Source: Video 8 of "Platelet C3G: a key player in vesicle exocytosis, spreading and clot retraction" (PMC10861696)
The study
The authors change the level of C3G, an activator of the GTPase Rap1, in mouse platelets and in the cell line PC12, and examine granule secretion, cell spreading and clot retraction.

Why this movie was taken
It belongs to the PC12 experiments, in which cells carrying a control (shCT) or a C3G-silencing (shC3G) construct were stimulated with high KCl (56 mM) and imaged live by TIRF microscopy, which shows fluorescence close to the coverslip. By file order, the red signal is most likely VAMP2-pHmScarlet, a pH-sensitive vesicle protein used to follow docking, fusion and pore formation. The file has no descriptive caption, so this is unsure: red could instead be NPY-tdOrange, a dense-core granule cargo. Whether this is a control or a silenced cell is also unsure. Single panel. The methods give one frame every 0.3 s for 30 s; this file has 41 frames, with no printed clock or scale bar.

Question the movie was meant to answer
How does the fluorescence of individual vesicles near the cell surface change over time after stimulation, and does this depend on C3G?

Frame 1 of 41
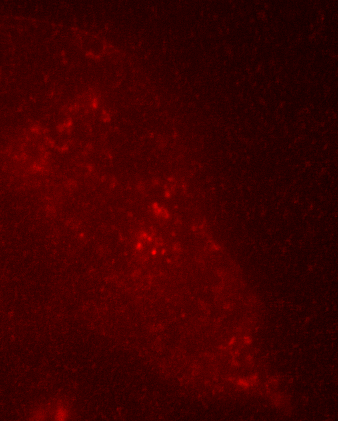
The PC12 cell, a chromaffin-derived neuroendocrine line, stores cargo in acidic granules and releases it when depolarization opens voltage-gated calcium channels. High KCl supplies that depolarization; calcium then acts through synaptotagmin so that VAMP2 on the vesicle zips up with syntaxin and SNAP25 on the plasma membrane and opens a fusion pore. If the label is VAMP2-pHmScarlet, as seems likely, acid dims a vesicle without hiding it: in insulin-secreting INS-1 cells, docked vesicles carrying this probe stay visible for 2 to 30 s before fusion (PMC7930027). A spot should then jump in brightness as its pore lets protons out, and fade as VAMP2 spreads into the membrane or the vesicle reseals and reacidifies. NPY-tdOrange would instead report cargo arriving and leaving. C3G, through Rap1, could affect docking, fusion or how far the pore opens.

At this first time point the cell's adherent footprint carries a diffuse haze that ends at a sloping free edge, consistent with some VAMP2 already in the plasma membrane. Discrete puncta cluster in the middle of the footprint and toward its tapering end, while irregular, linked patches elsewhere look more like endosomes or grouped vesicles. A single frame cannot tell vesicles that have just fused from docked ones whose label acid has only partly quenched, nor whether KCl has already acted.

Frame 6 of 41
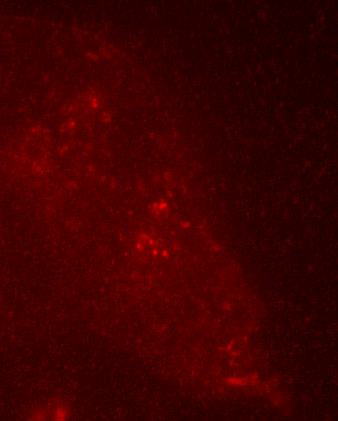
Over about 1.5 s the labelled organelles are mostly moving and rearranging, with no burst of fusion across the footprint. In the central cluster, a faint punctum moves toward its neighbour over the first few frames until the two can no longer be separated, and the joined spot grows brighter. This gradual gain fits vesicles meeting or sinking deeper into the evanescent field better than the jump expected when a pore opens. Near the tapering end, a bright patch draws out into a rod while a nearby punctum fades, and a curved, linked structure further up the cell resolves into separate spots. Such shapes suggest tubular endosomes, which probably also carry recycling VAMP2; in HeLa cells VAMP2 sits on transferrin-carrying endosomes and is needed for their vesicles to fuse (PMC4571095).

Between the central cluster and the free edge, a faint organelle drifts inward from the edge over the first five frames, then roughly doubles in brightness within a single interval at frame 6. A pore opening would give such a jump, but so would a moving organelle dipping closer to the membrane; outward spread of VAMP2 would favour fusion. An isolated spot disappears just as abruptly at the start, without a visible spreading cloud.

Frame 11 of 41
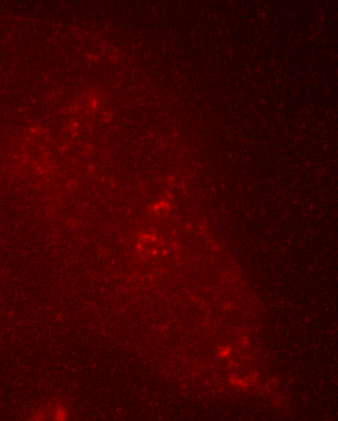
The organelle that brightened between the central cluster and the free edge dims again by frame 8 but does not vanish. It shifts back slightly toward the edge, stays visible as a faint, elongated spot, and begins to brighten again at frame 11, with no spreading halo at any time. A vesicle that had emptied its VAMP2 into the plasma membrane should not return in place within a second, so a persistent organelle bobbing in the evanescent field explains this better than full fusion. A pore that opened briefly and resealed remains possible, although reacidification usually takes seconds or longer.

Near the tapering end, a thin, branched organelle changes shape, briefly looks cross-like as a neighbouring spot meets it, then gathers into a compact, brighter patch, while the neighbouring rod bends and shortens. This stepwise remodelling suits a tubular endosome retracting, probably pulled by motors, better than a pore opening.

Most central-cluster puncta hold their positions, as tethered or docked vesicles would. One shifts slightly toward the adjoining patch and another dims, while the pair above becomes a linked arch. Still no synchronized fusion burst is evident, so any KCl response so far is sparse.

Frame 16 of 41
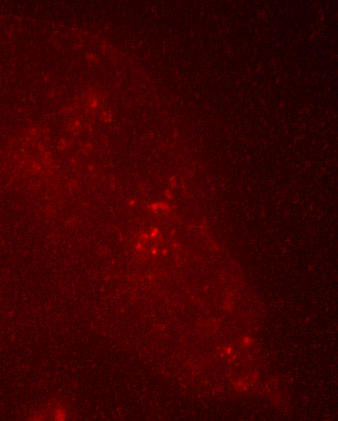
Vesicle delivery and endosome remodelling still dominate, and one newcomer shows why sudden brightening alone is not evidence of fusion. A compact punctum, barely detectable at frame 13, brightens sharply at frame 14 beside the arched structure, on the side away from the free edge, then travels along the cell over the next two intervals, faster in the second, while staying compact. A fully fused vesicle would spread its VAMP2 in place, so this is probably a carrier that entered the evanescent field and is moving on the cytoskeleton. The organelle near the free edge also brightens a second time at frames 12 and 13, then thins into a faint streak by frame 15, which again fits movement in depth better than a single pore opening.

In the central cluster, one punctum brightens and lengthens into a short rod over about 0.6 s, as a second vesicle joining it or a tubule extending would do, while its neighbours below stay put, still looking tethered. Near the tapering end, the compact patch separates into a bright spot with smaller satellites, possibly endosome fission or a vesicle group loosening. The punctum beside it gradually brightens and the neighbouring rod fades, changes that fit vertical movement.

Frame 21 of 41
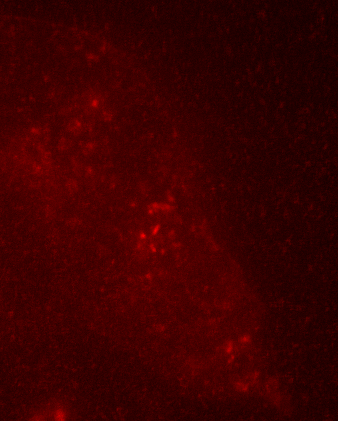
The central cluster is still being remodelled by trafficking, with no clear fusion. A faint punctum beside the rod brightens over about three frame intervals (0.9 s) and stays compact, while its neighbour just below dims. Material may be passing between the two along a tubule, or two vesicles may be moving oppositely in depth; a pore opening should brighten a vesicle faster. The rod persists and becomes slimmer and straighter, as a tubule would. Its lasting brightness does not require an open pore: if the label is VAMP2-pHmScarlet, a weakly acidic recycling endosome or simple closeness to the membrane would also keep it visible.

The carrier beside the arch fades over three intervals without a visible halo, is barely detectable at frame 20, and starts to return almost in place at frame 21. It therefore probably lifted partly out of the evanescent field rather than releasing its VAMP2. One lower punctum I called tethered stretches into a short rod, so it may instead be part of a tubule. A small spot appears under the arch only in the last frame. Near the tapering end, the satellites briefly line up as a second short rod, then dim.

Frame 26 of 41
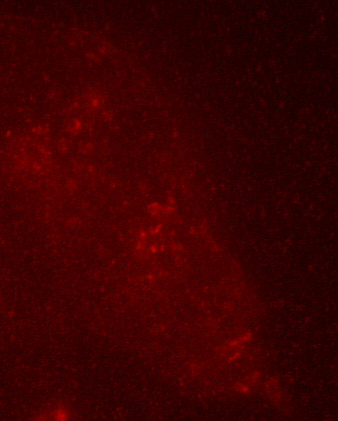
Endosome remodelling is now strongest near the tapering end, where an organelle appears to extend toward its neighbour. The patch there dims and loosens up to frame 25, then within one interval (0.3 s) its signal gives way to a nearly continuous streak with the adjacent spot. The satellite rod below swings to a shallower angle over the preceding frames and ends almost parallel to it. Two tubules drawn along similarly oriented cytoskeletal tracks would explain this, though aligned vesicles too close to resolve could look the same.

The carrier beside the arch brightens again until frame 22, then dims and slides back away from the arch. Such a return is hard to reconcile with VAMP2 lost to the plasma membrane, and suits a vesicle moving in depth and along a track. The arch itself breaks into two dimmer patches, as a vesicle group or tubule would if it came apart or lifted away. In the central cluster, the rod dims and bends, while the lower, stretched punctum rounds up again by about frame 24 without moving away. It could therefore be a tethered vesicle after all, or a short tubule retracting. Deeper under the cell body, a compact spot appears at frame 25 and brightens at frame 26, a new candidate for either arrival or fusion. There is still no synchronized exocytic burst.

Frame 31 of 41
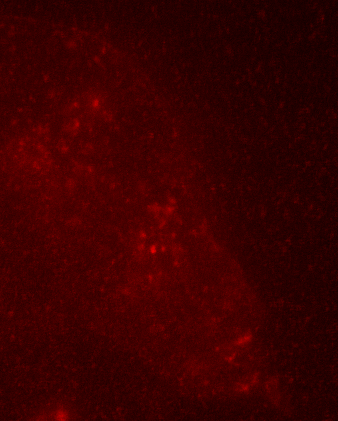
The candidate that emerged deeper under the cell body proves to be a moving carrier. From frame 27 it slides along the cell, draws out into a short rod by frames 28 and 29, then blurs and fades to a faint smudge by frame 31. A vesicle that had fused would stay put while its VAMP2 spread, so transport along a track, followed by withdrawal from the evanescent field, is the better reading.

In the central cluster, the rod fades throughout the interval (about 1.5 s) and its remaining signal shifts toward the arch, as a tubule would if it retracted or lifted from the membrane. The arch stays dim and broken. The punctum below brightens by about frame 28, then stays bright, compact and in place. That persistence suits a tethered organelle settling closer to the membrane; a vesicle that had opened and stayed open without losing VAMP2 is less likely.

Near the tapering end, the streak shortens by about a quarter by frame 28 and then holds as a short bar, while the lower rod dims and bends. The organelle and its neighbour have therefore stayed joined or overlapping, as a retracting tubule or two merged endosomes would. There is still no synchronized exocytic burst.

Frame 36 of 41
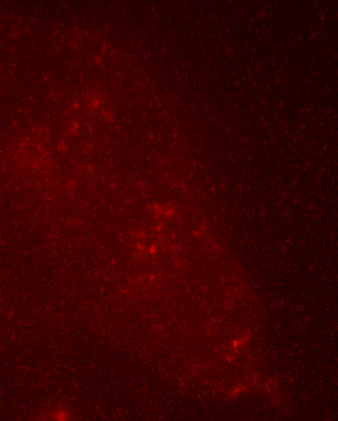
The tubular endosome near the tapering end produces the sharpest brightening so far. A compact, bright spot appears at its inner end within one interval (frame 32 to 33), persists through frame 34, then dims and draws out toward the satellite organelles by frames 35 and 36. The speed would suit a pore opening and de-quenching VAMP2-pHmScarlet, but no spreading halo is visible. The later stretching instead favours label gathering in a tubule tip that dips toward the membrane and then extends, perhaps as a carrier begins to bud. Fusion remains possible, but is not the simplest reading.

In the central cluster, the bright punctum stays in place, further supporting tethering, while its small neighbour fades by about frame 34. A short rod becomes clearer beneath the arch, and the punctum lower down brightens briefly around frames 33 and 34, as a small vertical movement could cause. Activity remains local and unsynchronized, without a clear exocytic burst.

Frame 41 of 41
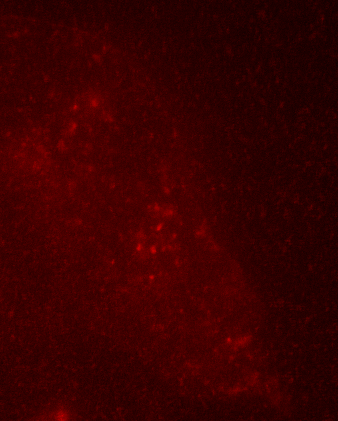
Trafficking near the membrane continues to the end. In the central cluster, a punctum on the inner side of the bright one, faint in the last interval, brightens over about three intervals to a peak near frame 39, then dims slightly. It had probably stayed tethered and moved in depth; a pore opening should brighten it faster. The small neighbour on the opposite side, which had faded, returns only weakly by frames 40 and 41. The bright punctum between them holds its position. The short rod beneath the arch persists and is brightest in the last frame, lying along the line where the earlier rod retracted, so a tubule may be extending there again. On the far side of the arch, a compact spot emerges by frame 38, edges toward the arch, then backs away, like a carrier switching direction on its track.

Near the tapering end, the endosome's bright inner spot is lost within one interval without a resolvable halo, but a compact spot re-forms at that end by frames 39 to 41, slightly further inward. Repeated gathering of label suits a mobile tubule tip or budding carrier better than one fusion event. The lower rod thins and fades.

Across these roughly 12 s, I see no synchronized or unambiguous fusion. Sparse exocytosis remains possible, and this single cell cannot show whether C3G matters.

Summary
PC12 cells secrete when depolarization admits calcium and SNARE proteins, including VAMP2, open fusion pores. If the label is VAMP2-pHmScarlet, docked vesicles should already be faintly visible (PMC7930027), brighten as their acid escapes at fusion, then dim as VAMP2 spreads or the lumen reacidifies. Assuming 0.3 s per frame, the movie covers about 12 s. Trafficking and organelle remodelling dominated throughout. Early on, a faint organelle near the free edge doubled in brightness at 1.5 s, dimmed by 2.1 s, brightened again at about 3.3 s and thinned away by 4.2 s. At 3.9–4.5 s a compact carrier entered beside the central arch and moved along the cell, nearly faded by 5.7 s, then returned at about 6.3 s. The arch broke up and dimmed from about 6 s. The central cluster formed a rod that faded by about 9 s, with a shorter rod along the same line afterwards, while a punctum below it stayed nearly in place to the end. Near the tapering end, a probable tubular endosome joined its neighbour into a streak around 7.5 s, shortened to a bar by 8.1 s, brightened sharply at 9.3–9.6 s, then stretched. Label gathered again at its inner end by 11.4–12 s. The diffuse membrane haze did not rise; it fell by nearly a fifth, probably through bleaching, so no net delivery of label to the membrane is detectable.

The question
The movie answers the first half partly and the C3G half not at all. Individual organelles fluctuate independently: some dim and return over one to two seconds, some appear and move off, and others stay bright for seconds. The best fusion candidate is the sharp brightening near the tapering end (frames 33–36). It spreads no resolvable halo and later stretches like a tubule, so vertical movement or tubule remodelling explains it at least as well. The free-edge organelle (frames 6–7) is a weaker candidate, because it was present before the jump and persisted and brightened again after it. I see no synchronized burst. The time of KCl addition, the label and the construct are unknown, and no cell marked as a control is available for comparison.

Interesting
First, the organelle near the tapering end repeatedly extended, retracted and gathered label at its inner end (frames 26–41). It may be a recycling endosome producing carriers. I am moderately sure it is tubular, less sure about budding. Co-imaging Rab11 or transferrin receptor, with nocodazole to remove microtubules, would test this.

Second, several central-cluster puncta kept nearly the same positions while their brightness changed (frames 1–41). This could mark a preferred tethering site; I am fairly sure of the persistence, not of docking. Imaging syntaxin or SNAP25 alongside, and comparing control with C3G-silenced cells, would help.

Third, three spots that brightened as abruptly as a fusion event turned out to move or to return (frames 6–13, 14–23 and 25–30). They are probably carriers moving in depth and along tracks, so counting fusions by brightness jumps alone would overcount; brief pore openings are not excluded. A pH-insensitive second label, faster imaging and brief acid quenching from outside would separate arrival from pore opening.

